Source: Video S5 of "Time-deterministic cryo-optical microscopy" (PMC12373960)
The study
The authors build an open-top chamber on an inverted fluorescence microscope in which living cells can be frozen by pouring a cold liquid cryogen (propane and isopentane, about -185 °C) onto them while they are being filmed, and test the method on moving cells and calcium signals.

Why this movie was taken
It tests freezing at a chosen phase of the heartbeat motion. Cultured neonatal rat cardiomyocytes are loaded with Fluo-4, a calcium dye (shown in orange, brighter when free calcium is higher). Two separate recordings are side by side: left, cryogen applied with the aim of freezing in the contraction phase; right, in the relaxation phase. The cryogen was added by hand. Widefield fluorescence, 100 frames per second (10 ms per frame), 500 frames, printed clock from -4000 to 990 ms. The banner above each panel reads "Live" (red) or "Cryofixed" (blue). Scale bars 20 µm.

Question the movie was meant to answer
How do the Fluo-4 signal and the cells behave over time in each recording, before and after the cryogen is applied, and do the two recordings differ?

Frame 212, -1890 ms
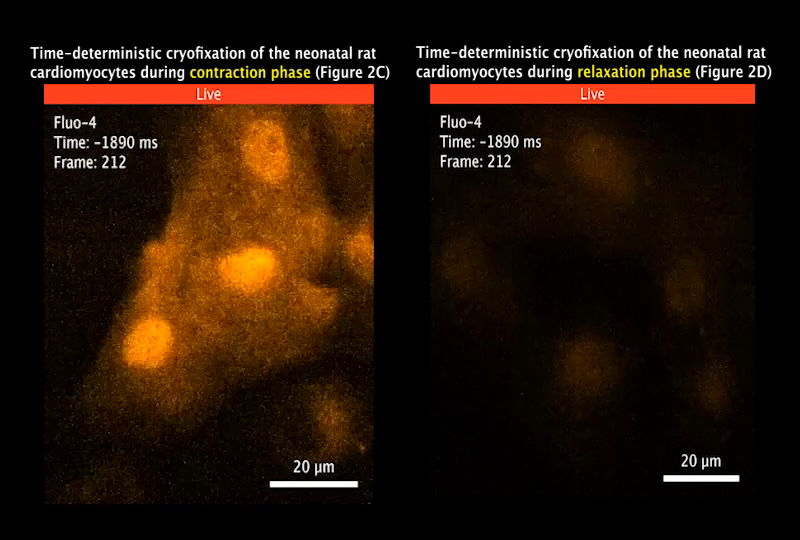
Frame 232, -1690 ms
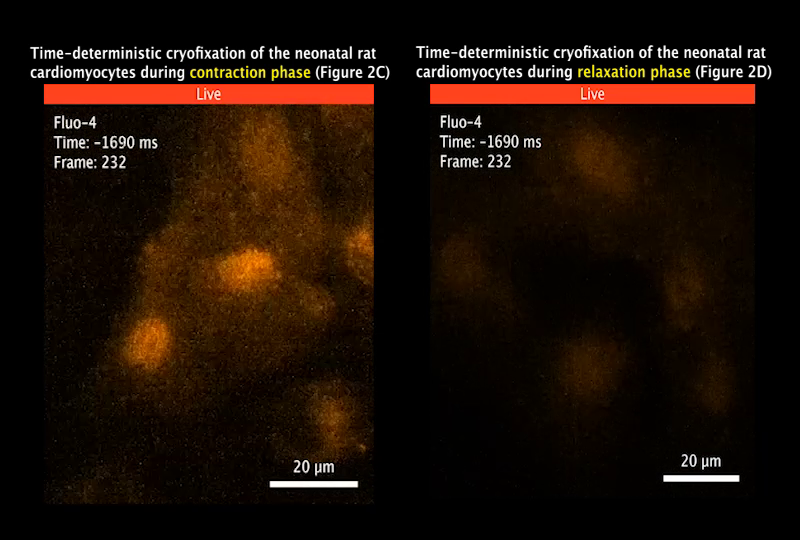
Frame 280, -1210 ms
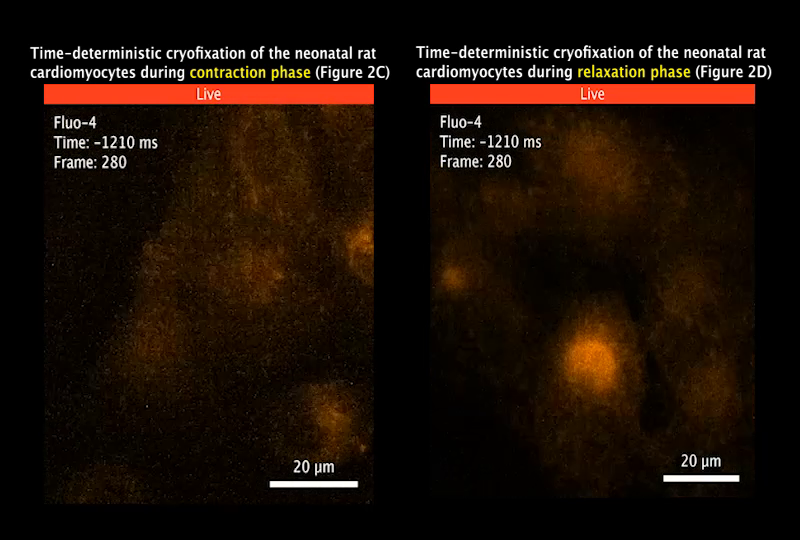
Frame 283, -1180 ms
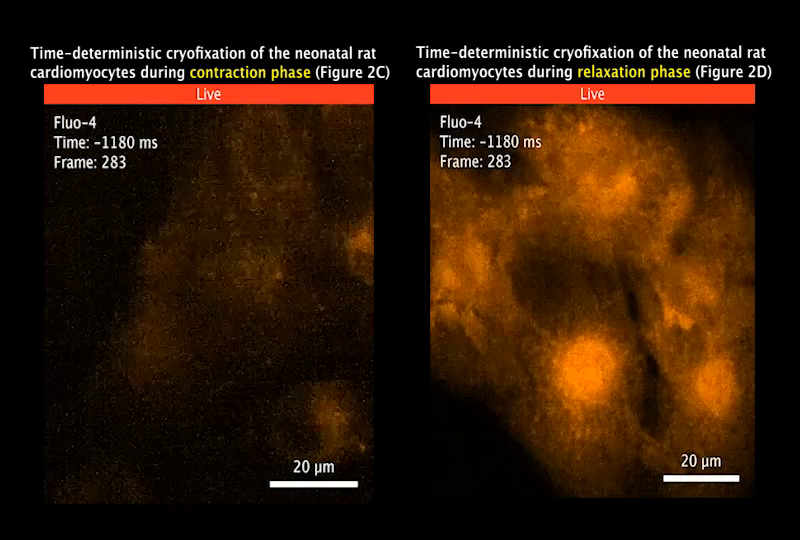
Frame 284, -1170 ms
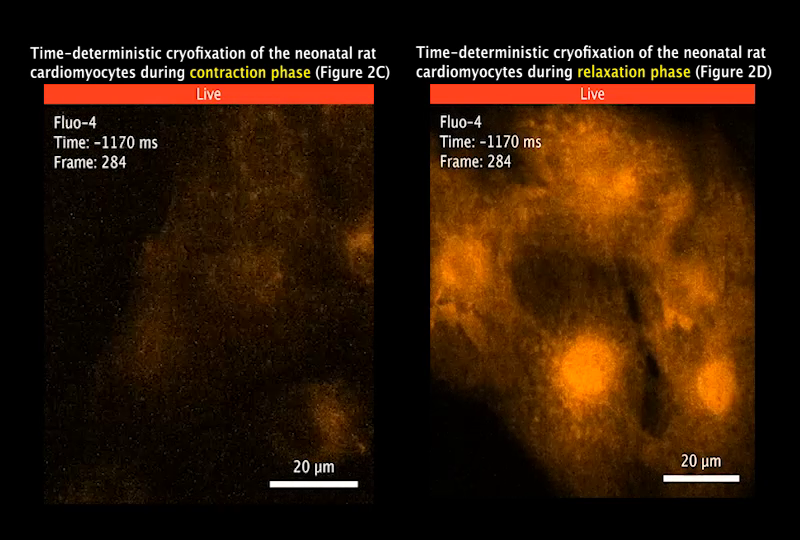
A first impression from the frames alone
A spontaneous calcium wave wraps one nucleus, stalls there, and the nucleus fills afterwards. Frames: two spots beside the nucleus (frame 257) become a bright crescent with a dark notch (frame 271), then a compact disc centred on the nucleus (frame 280). The wave does not cross the cell. Knowledge: calcium waves in overloaded myocytes often run the length of the cell, and confinement suggests that release sites or store load drop away from the nucleus. Inference: a perinuclear or envelope-linked store may be a separately excitable compartment that can load a nucleus without a beat. It is also a natural test of nuclear entry, because the nuclear rise follows a local release on one side and not a whole-cell transient.

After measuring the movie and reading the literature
A calcium wave at one nucleus dies early
In one heart cell filmed between two heartbeats, a patch of calcium release starts at two spots beside the nucleus, grows for about a fifth of a second, stops without crossing the cell, and leaves the nucleus lit from one side towards the other.

Neonatal heart cells fire small calcium releases between beats; some grow into waves. In one cell of the relaxation recording, such a wave forms against the lower nucleus and stops there. This is one event in one observed long pause.

It begins at frame 252, about 3 um outside the right rim, with a second focus at the upper rim two frames later. The foci merge into a crescent. Area grows from 8 um2 to 434 by frame 269 and is nearly flat at about 500 before the beat starts at frame 280. Five of eight sectors of rim cytoplasm fire, at 38-87% of beat amplitude; three (west, southwest, south) stay at 3-7%. The wave therefore does not wrap the nucleus. The silent side is cytoplasm that lights in the next beat. The eastern stop may be a cell border.

The nucleus lights from the northeast at roughly 45-50 um/s. Its northeast part stays bright while the adjoining cytoplasm fades, and its southwest part rises beside silent cytoplasm. That argues against simple blur, although no confocal section exists.

The cause is untested: no receptor block, store measurement or membrane stain. I favour an abortive wave from ordinary release sites with mainly passive entry into the nucleus. Some measurements go against passive entry alone. The diffusion fit (94% of variance) lags on the far side, leads early on the near side, needs a high free diffusion constant, and the front does not slow as diffusion should.

A special perinuclear store is not excluded. The same nucleus had two smaller releases earlier in the pause. The count of local rises near nuclei is inconclusive: 4 of 15 within 3 um against 2.6 expected, but 7 of 15 within 3.3 um, and 3 of 15 well inside nuclear outlines against 0.75 expected. Release reaching about 11 um beyond the rim speaks against a store limited to the envelope.

The full pattern appears in none of four other movies opened. VideoS6 has one partly similar event that then branches onward, in high calcium; VideoS1 waves run past the nucleus.

The paper does not report it: Fig. 2d skips this interval and its line plot lies elsewhere.

The nearest paper opened, a review, already says that nuclei respond to spontaneous local releases. Nuclear entry by diffusion and mini-waves are also described. Luo 2008, on nuclear waves in these cells, could not be read. What is left is the geometry of a single clear case: a one-sided release and a one-sided nuclear fill.

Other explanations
1. Separately excitable perinuclear or envelope store: 15%. For: foci at the rim, repeats at the same nucleus, far-side nuclear rise faster than the model, steady front speed, and some cut-offs of the clustering count. Against: release reaches about 11 um beyond the rim and only 5 of 8 rim sectors fire. Decisive test (receptor block, envelope sensors) not available.
2. Stop at cell borders: 7% as the whole cause. Plausible in the east (cleft) and perhaps the north (dark zone). Against for W, SW and S: that cytoplasm lights in the next beat and no border is visible beside the nucleus. No membrane stain.
3. Wave above or below the nucleus, with no true nuclear rise: 5%. Against: nuclear signal outlasts the adjoining cytoplasm. Constant front speed is partly for it. No confocal section.
4. Slow wave cut off by the next beat: 2%. Area nearly flat and cytoplasm decaying before f280.
5. Display or compression artefact: under 1%.

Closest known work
Nearest opened: PMC10046765 (passages), a review stating that the nucleus reacts to spontaneous local sparks and puffs with a brief nuclear rise independent of cytoplasmic calcium. Same principle. What is left as new: one filmed case of a two-focus, one-sided, stopped wave with a directional nuclear fill in a beating neonatal cell.
PMC6373492 (passages): adult rat; nuclear transient follows cytoplasm by diffusion through pores. Differs: line scans of whole-cell beats.
PMC3163583 (passages): calcium mini-wave filmed at 100 Hz in a trout atrial cell; no nuclear entry in the passages read.
PMC9527928 (passages): review; IP3 raises sparks in cytosol and nucleus and waves in the nucleus of neonatal rat myocytes, citing Luo 2008.
PMC2266086 (Luo 2008): not in the open collection, NOT read. Likely the closest work, and it could already show this event.
PMC3944219 (passages): envelope store background. PMC3338611 (passages): spontaneous sparks in neonatal rat myocytes.

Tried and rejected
Repeated frames, saturation and frame rescaling as causes: rejected. Clustering of local rises at nuclei: inconclusive, depends on cut-off. Wave as trigger of the next beat: at f280 the rise is equal (+18) south of the nucleus, in the E cell and SE, so not supported, but 10 ms frames cannot settle it. Left panel: rises of up to 51 grey levels at small spots and a neighbouring edge in the pause, not followed up. Recurrence in the second pause: not testable, because freezing comes about 1.2 s after the beat and the event came about 2.5 s after.

